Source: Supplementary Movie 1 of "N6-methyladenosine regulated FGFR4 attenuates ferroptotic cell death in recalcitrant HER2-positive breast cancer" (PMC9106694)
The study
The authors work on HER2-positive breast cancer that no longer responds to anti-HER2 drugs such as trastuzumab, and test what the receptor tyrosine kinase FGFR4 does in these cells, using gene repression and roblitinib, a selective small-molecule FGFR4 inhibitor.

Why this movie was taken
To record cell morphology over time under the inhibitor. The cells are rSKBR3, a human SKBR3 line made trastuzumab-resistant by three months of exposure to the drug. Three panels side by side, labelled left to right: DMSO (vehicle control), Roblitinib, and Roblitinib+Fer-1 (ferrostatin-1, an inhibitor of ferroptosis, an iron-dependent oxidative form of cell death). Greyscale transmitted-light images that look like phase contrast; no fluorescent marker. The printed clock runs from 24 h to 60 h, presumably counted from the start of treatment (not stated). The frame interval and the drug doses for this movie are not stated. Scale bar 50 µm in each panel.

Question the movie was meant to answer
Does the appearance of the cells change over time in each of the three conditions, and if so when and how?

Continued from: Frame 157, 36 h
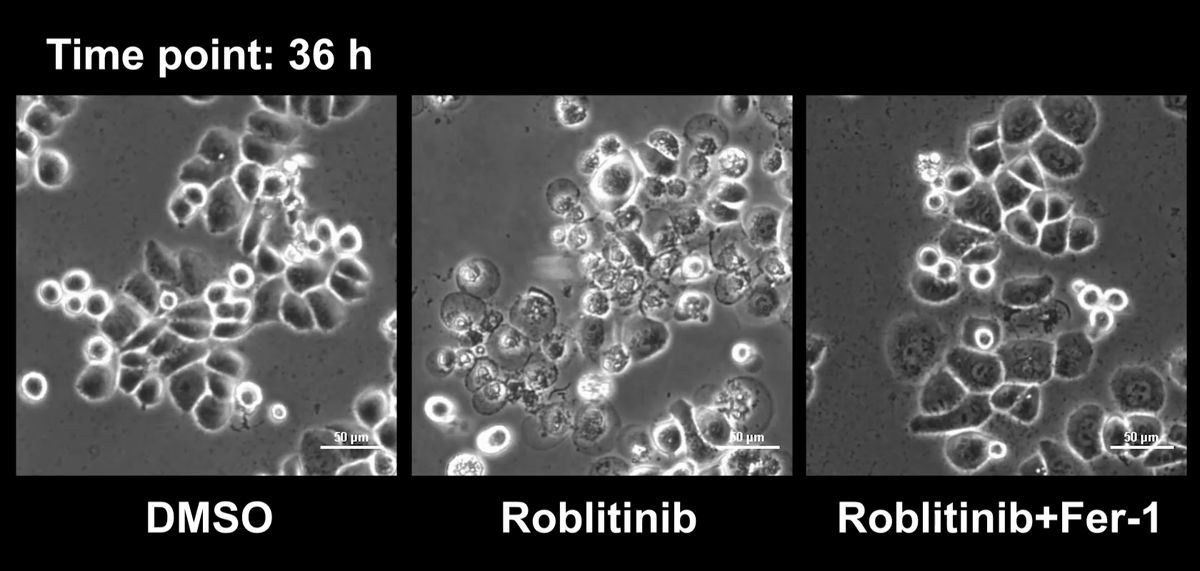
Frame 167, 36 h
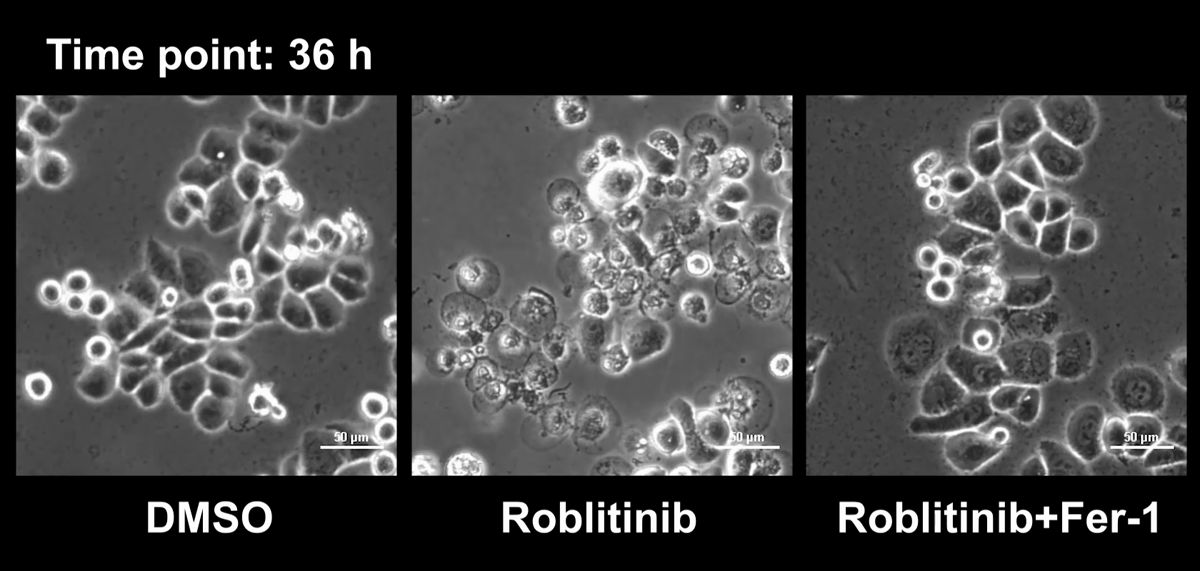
Roblitinib-treated rSKBR3 cells stay in the lull: no adherent cell clearly balloons, the ghosts remain inert, and the bordered survivors in the lower group keep their outlines. One large survivor at the top of the larger island, the body formed early on when two neighbours lost their shared border, gradually gains a brighter halo, so it is rounding up with its dense cytoplasm still contained. It may be losing adhesion or entering mitosis; membrane failure should instead make it paler.

In DMSO, a rounded cell between the islands elongates late, as a cell entering anaphase or cytokinesis would. The cell that rounded at the lower edge starts blebbing over its retraction fibres, on course for cytokinesis. Rounded cells at the upper island's far edge also start blebbing.

With ferrostatin-1, the cell rounded beside the compact pair abruptly turns lumpy, about two hours after it rounded; division is likely, apoptosis possible. A flat neighbour under the same pair rounds up within one or two frames, perhaps the next to divide. The beads at the upper edge gather into smooth-rimmed bodies, which weakens the apoptosis reading there. The bordered island still holds, and the bright cluster beside it departs, confirming drift.

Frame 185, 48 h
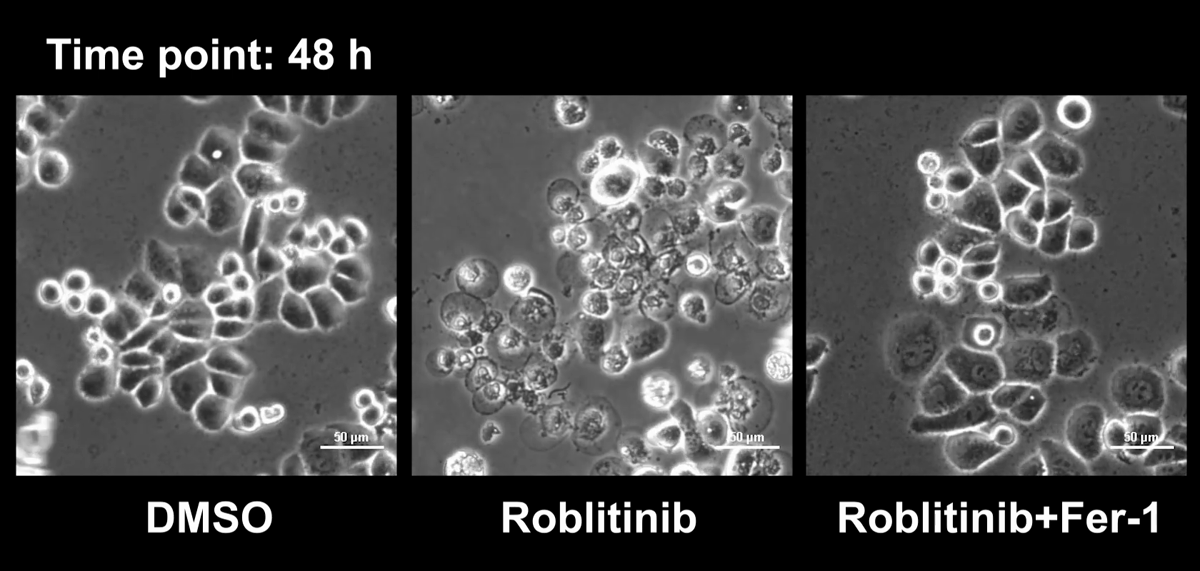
DMSO cells divide repeatedly, and this interval shows the sequence clearly. Four separate rounded rSKBR3 cells (between the islands, at the lower edge, at the outer edge of the lower island, and alone on the dish) bleb at different times, and each resolves into two compact, bright-rimmed bodies. Blebbing followed by paired, smooth products fits contractile cortex activity during cytokinesis and slow re-adhesion of the daughters.

With ferrostatin-1, the lumpy cell beside the compact trio gives way to one bordered and one round daughter. Then the newest member of the trio, the flat cell that had just rounded, blebs about an hour and a half after rounding and settles into compact bodies, probably daughters too. The island around them holds.

Under roblitinib, the lull continues. Ghosts stay inert, and loose bodies arrive late. The large rounded survivor keeps its bright halo, so its membrane probably still holds, but it has not divided, which leaves mitosis unsupported. I see no clear division among the survivors. The clock now reads 48 h.

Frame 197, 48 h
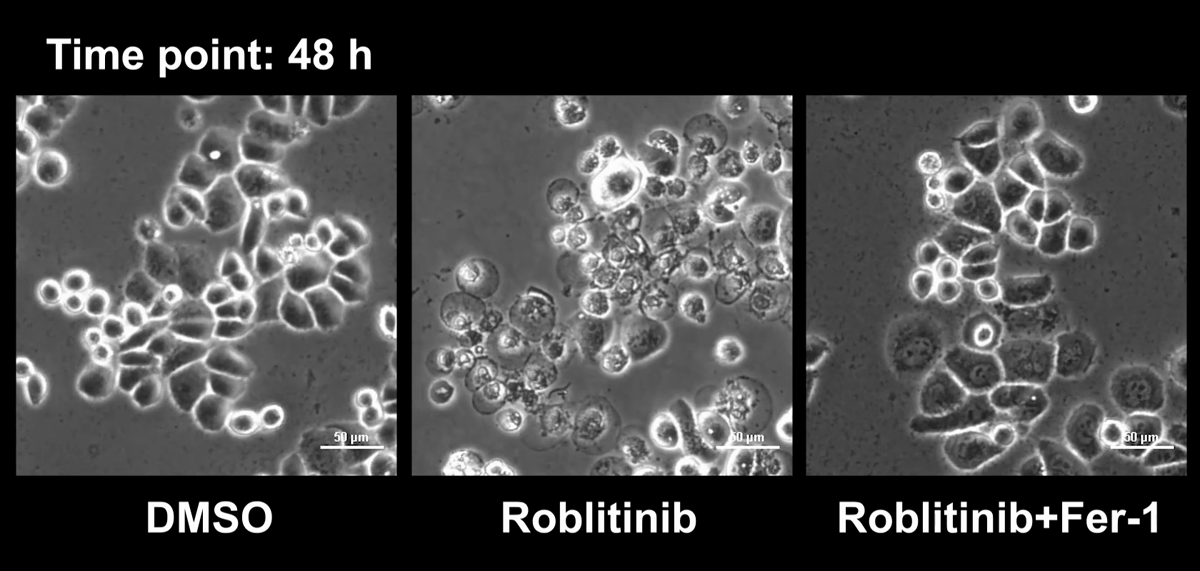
Roblitinib kills again late in this interval, ending the lull. A small, round, phase-bright rSKBR3 cell among the ghosts of the larger island holds its halo at first, then widens and dims, and finally becomes a pale, granular disc. It stays in place throughout, so its dense contents have probably leaked through a failing membrane rather than the cell drifting off. This suggests that some survivors were only delayed, perhaps by stronger peroxide defences or less iron, though without a lipid-oxidation marker that is a guess. The large rounded survivor stays bright, and the bordered cells in the lower group hold. Loose bodies sweep past without settling for long.

With ferrostatin-1, the bordered island holds, and the lumpy group at its edge is now compact and smooth, supporting division or re-adhesion over death.

In DMSO, the lower-edge daughters become two clean round cells, and compact cells on the upper island's right side flatten into bordered neighbours. Granular beads appear among them, from a local death or trapped debris, without visible harm to adjacent cells.

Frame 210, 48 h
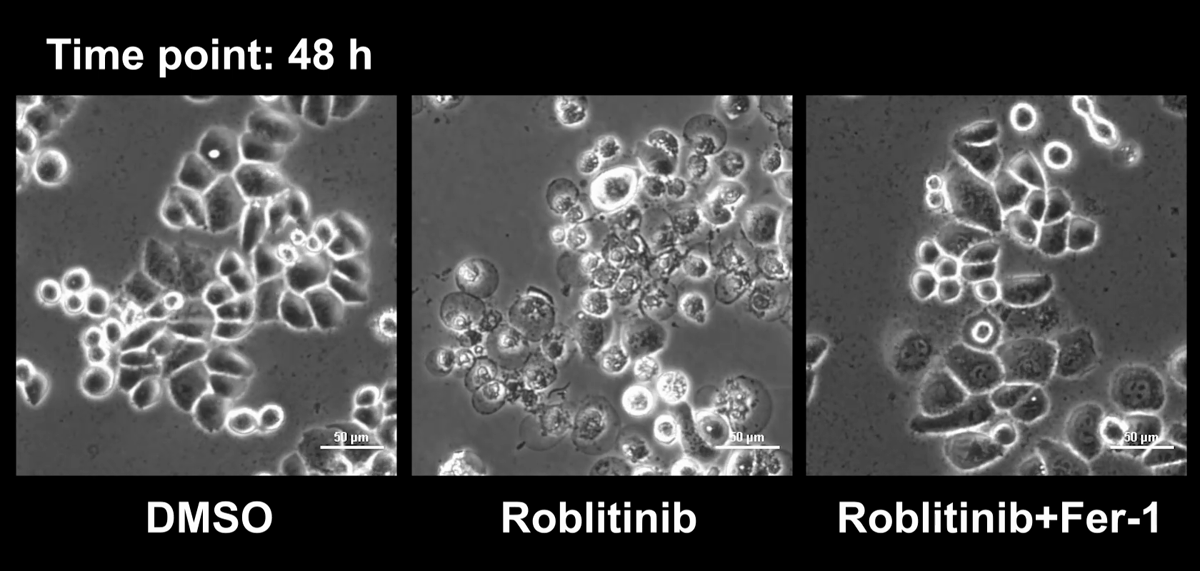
Ferrostatin-1-treated rSKBR3 cells probably keep entering mitosis under FGFR4 inhibition. At the top of the island, two neighbouring adherent cells round up into smooth, phase-bright spheres about midway through the interval, the uppermost slightly earlier, as cells do when they release most of their adhesions and stiffen their cortex to divide. Neither divides here, so detachment remains possible. The rest of the island holds. A granular clump at its edge vanishes late, so it was loosely held; it had coarsened from one of the beaded bodies there, so it was probably an isolated death.

Under roblitinib, I see no fresh ballooning. The ghosts stay inert, the large survivor keeps its halo without dividing, and the dense, bordered cells at the larger island's lower edge persist, so the late death in my last note remains a single event. Granular bodies gathering in the gap have drifted in.

In DMSO, the beads in the upper island resolve into compact, smooth-rimmed bodies, so my death-or-debris reading weakens in favour of division or re-adhesion. A rounded cell in the lower island, beside the compact foursome, newly blebs, its fate still open.

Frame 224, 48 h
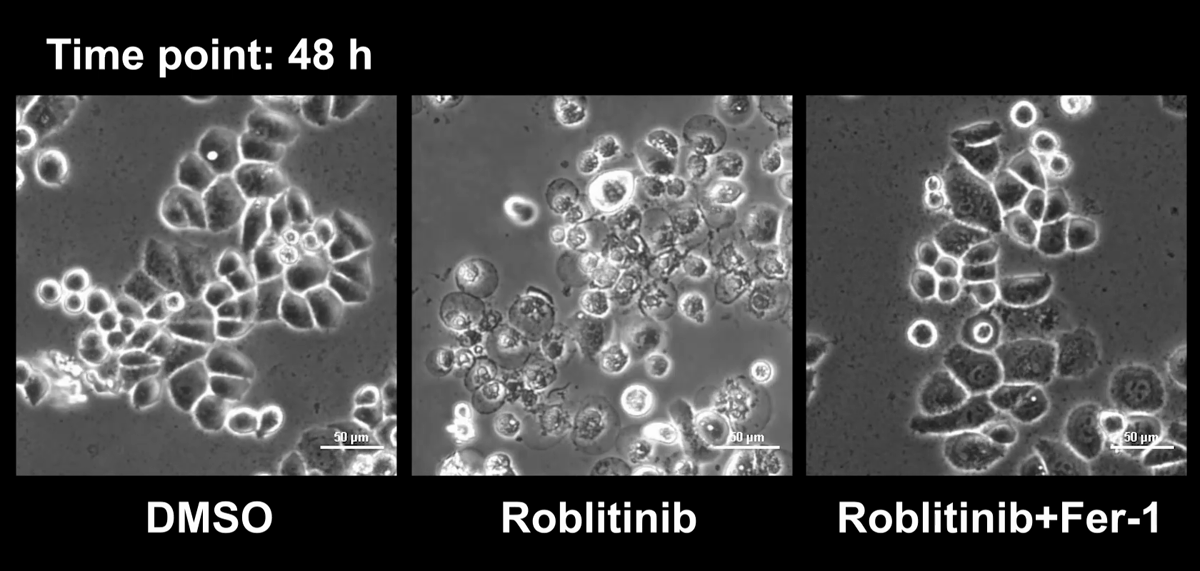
Roblitinib kills one of the survivors I had noted as persisting: a dense, bordered rSKBR3 cell at the lower edge of the larger island. It first loses its sharp bright edge, then within a few frames becomes a broad, pale sphere around a hazy core and stays in place. This order suggests gradual loss of spreading, then abrupt membrane failure with swelling. Its dark neighbour persists, so contact with a dying cell does not guarantee immediate death. A small dense cell on the far side of that island also fades, probably in the same way. The large survivor keeps its halo.

With ferrostatin-1, the lower of the two cells that rounded up last time turns lumpy, then resolves into two compact bodies, supporting mitosis over detachment; the upper stays round. A thin, spread cell beside the island also contracts into a bright sphere, perhaps to divide. The compact body long perched at the lower edge finally flattens into a bordered cell, so it was alive.

In DMSO, the blebbing cell in the lower island resolves into smooth, compact bodies, probably daughters. A bordered cell at that island's edge abruptly rounds up early, and about an hour and a half later starts to bleb; debris sweeps past it at the same moment.

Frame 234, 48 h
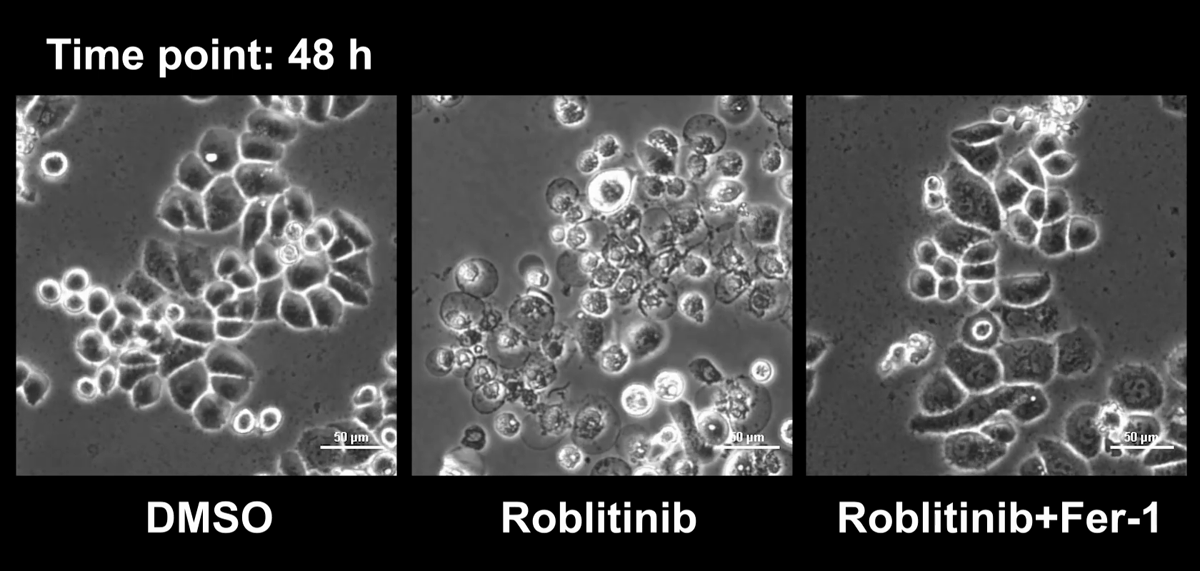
Roblitinib kills a loosely attached rSKBR3 cell by ballooning, so this death does not require a cell to be spread within an island. The smooth, bright-rimmed cell apparently drifts in, lodges against a ghost at the top of the smaller island and holds its halo. Then it widens, fades and becomes a pale sphere with a small granular core. Its bright rim fits my earlier suggestion that some loose cells have intact membranes; its collapse looks like later membrane failure with leakage of dense cytoplasm. Contact with the ghost may be incidental. The large survivor keeps its halo.

With ferrostatin-1, the two compact bodies at the upper edge flatten into adjoining, bordered cells, which firmly supports division. The round cell above them turns lumpy late, and so does the thin, spread cell that had contracted into a sphere; cytokinesis or death remains possible for both.

In DMSO, the blebbing cell at the lower island's edge draws together into two compact, smooth daughters. The isolated cell beyond the upper island tightens into a bright sphere, perhaps entering mitosis, and the islands hold.

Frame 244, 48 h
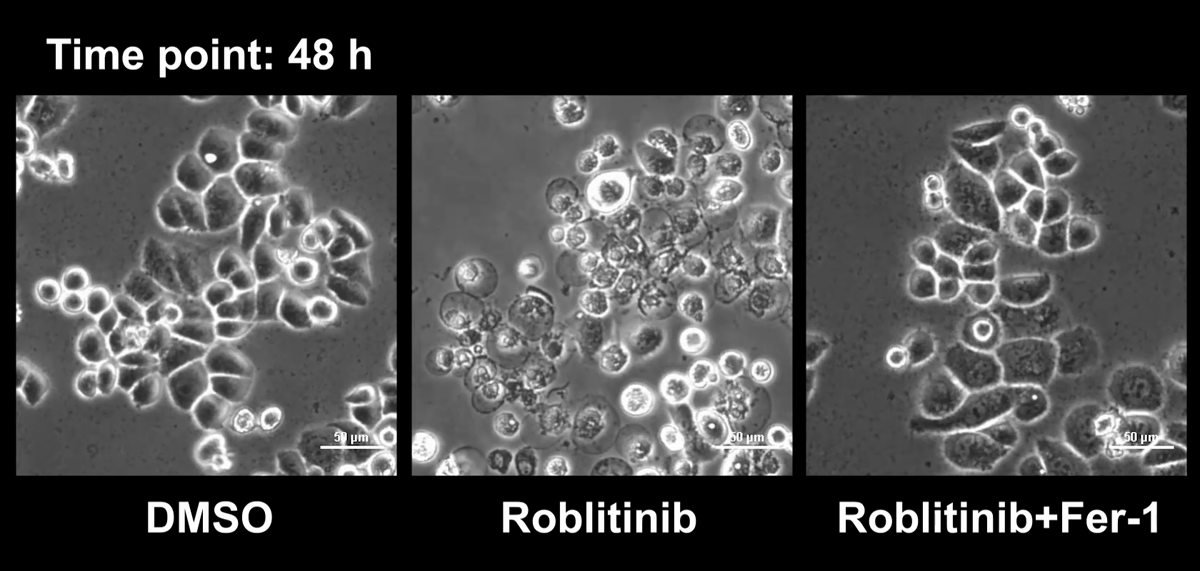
Roblitinib-treated rSKBR3 cells enter another lull: no resident clearly balloons, the ghosts stay inert and the large survivor keeps its halo without dividing, so its membrane probably still holds. Loose phase-bright cells collect below the larger island, and one lodges at its upper edge. Some have smooth rims and may still be intact, but they come from elsewhere and are not recovery or growth. A small dark cell among them disappears and was probably swept away.

With ferrostatin-1, both open fates resolve toward division. The thin cell that had contracted and turned lumpy becomes two bodies, one flattening beside its still-round partner, and the lumpy group at the top of the island settles into a chain of compact, smooth cells. Some bright material there leaves, so not all of it belonged to them.

In DMSO, the isolated sphere turns lumpy and then two-lobed, supporting mitosis, although loose cells may have joined it. Two cells in the upper island round up late, probably for mitosis. One of the two round daughters at the lower edge, which never re-spread, turns coarsely granular without ballooning, probably a background death after failed re-attachment; a lumpy body beside it arrives abruptly.

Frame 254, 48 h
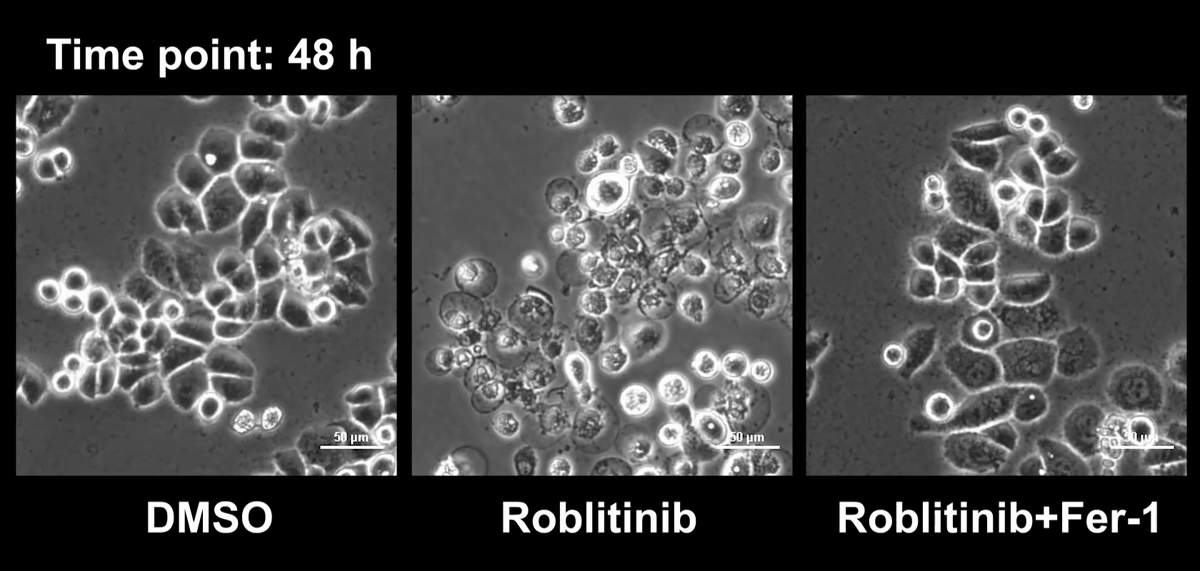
Ferrostatin-1-treated rSKBR3 cells keep retracting to round up, probably for mitosis, despite FGFR4 inhibition. One cell in the upper island contracts into a compact, bright sphere early; a polygonal cell in the lower island follows late, pulling in from its borders over a few frames. Neither divides yet. The small round cell between them, left from an earlier division, still sits on its flattened sister without re-spreading.

Under roblitinib, the lull mostly holds: ghosts stay inert, the large survivor keeps its halo, and bright cells sweep past or lodge in the gap. One dark, granular cell in that gap, however, abruptly pushes out a smooth, clear bulge late. That suggests membrane lifting off a weakened cortex and filling with fluid; in other cells a single swelling bleb marks ferroptosis before the membrane finally breaks (PMC8167089), so this is probably another death.

In DMSO, beads in the lower island resolve into compact, bordered cells, supporting division, and a bordered cell at its lower edge rounds up. The lumpy body there leaves, confirming drift, and the second of the paired daughters turns granular like the first. Fresh beads abruptly surround a rounded cell in the upper island little more than an hour after it rounded, as blebbing at division would.

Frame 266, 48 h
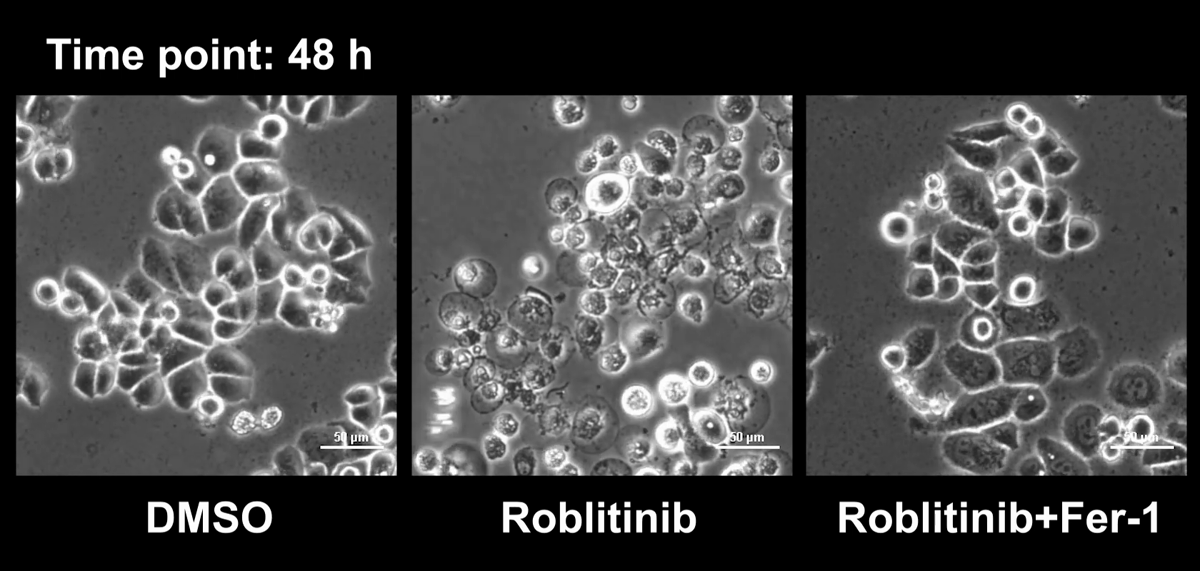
Ferrostatin-1-treated rSKBR3 cells move further through probable mitosis despite FGFR4 inhibition. The cell that contracted in the upper island stays round for about two hours, blebs, then begins settling into compact bodies, probably daughters. A neighbour just below it rounds up early in the interval, and a crescent-shaped cell farther down pulls in and rounds late. The sphere in the lower island gives way to a granular, beaded strand at the end, so cytokinesis or death remains open. A bright sphere beside the island arrives abruptly, so probably drifted in.

In DMSO, the beads in the upper island clear to leave two compact, bright-rimmed cells, favouring division over death or debris. One compact cell at the island's outer edge flattens, a bordered cell at the top rounds up, and a rounded cell at the far edge starts blebbing.

Under roblitinib, the ghosts stay inert and the large survivor keeps its halo, but a bright, bordered survivor near the upper edge abruptly loses its halo at the very end and turns dark and granular. It had kept its outline through all the earlier deaths, so its membrane probably held until now.

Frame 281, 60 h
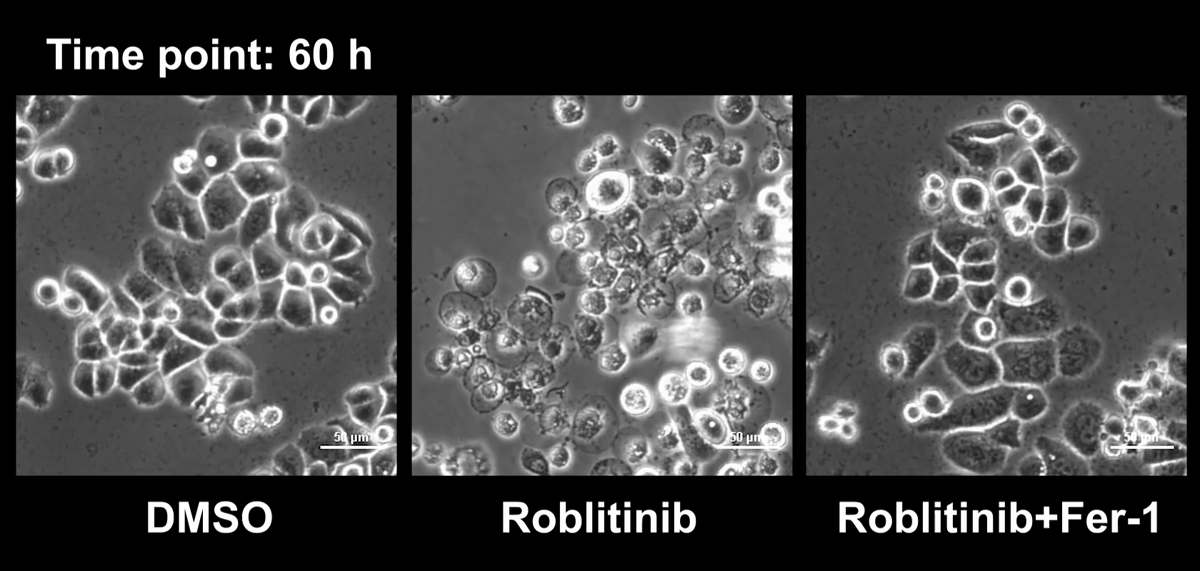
Roblitinib still kills at the end. The survivor near the upper edge that lost its halo swells over the next two hours into a pale, thin-rimmed sphere around a granular core, the same course as the first deaths, so late survivors were delayed rather than safe. The other ghosts stay inert, and the large survivor keeps its halo without having divided.

Ferrostatin-1-treated cells complete another probable division while FGFR4 is inhibited. The beaded strand by the lower island draws together over several frames into two smooth, bright-rimmed bodies, so cytokinesis now fits better than death. Beside it, the still-round partner of the earlier thin cell loses some of its halo and gains a ruffled edge, as a daughter does when it starts to re-spread. Late in the interval, the large polygonal cell of the upper island pulls in to a bright oval, perhaps to enter mitosis, and a round cell beside it starts to bleb in the last frames. The former crescent-shaped cell stays round without daughters. The bright sphere leaves, confirming drift.

In DMSO, the blebs at the far edge resolve into a compact round cell, while a rounded cell at the lower edge becomes a beaded mass, its fate open. The clock now reads 60 h.

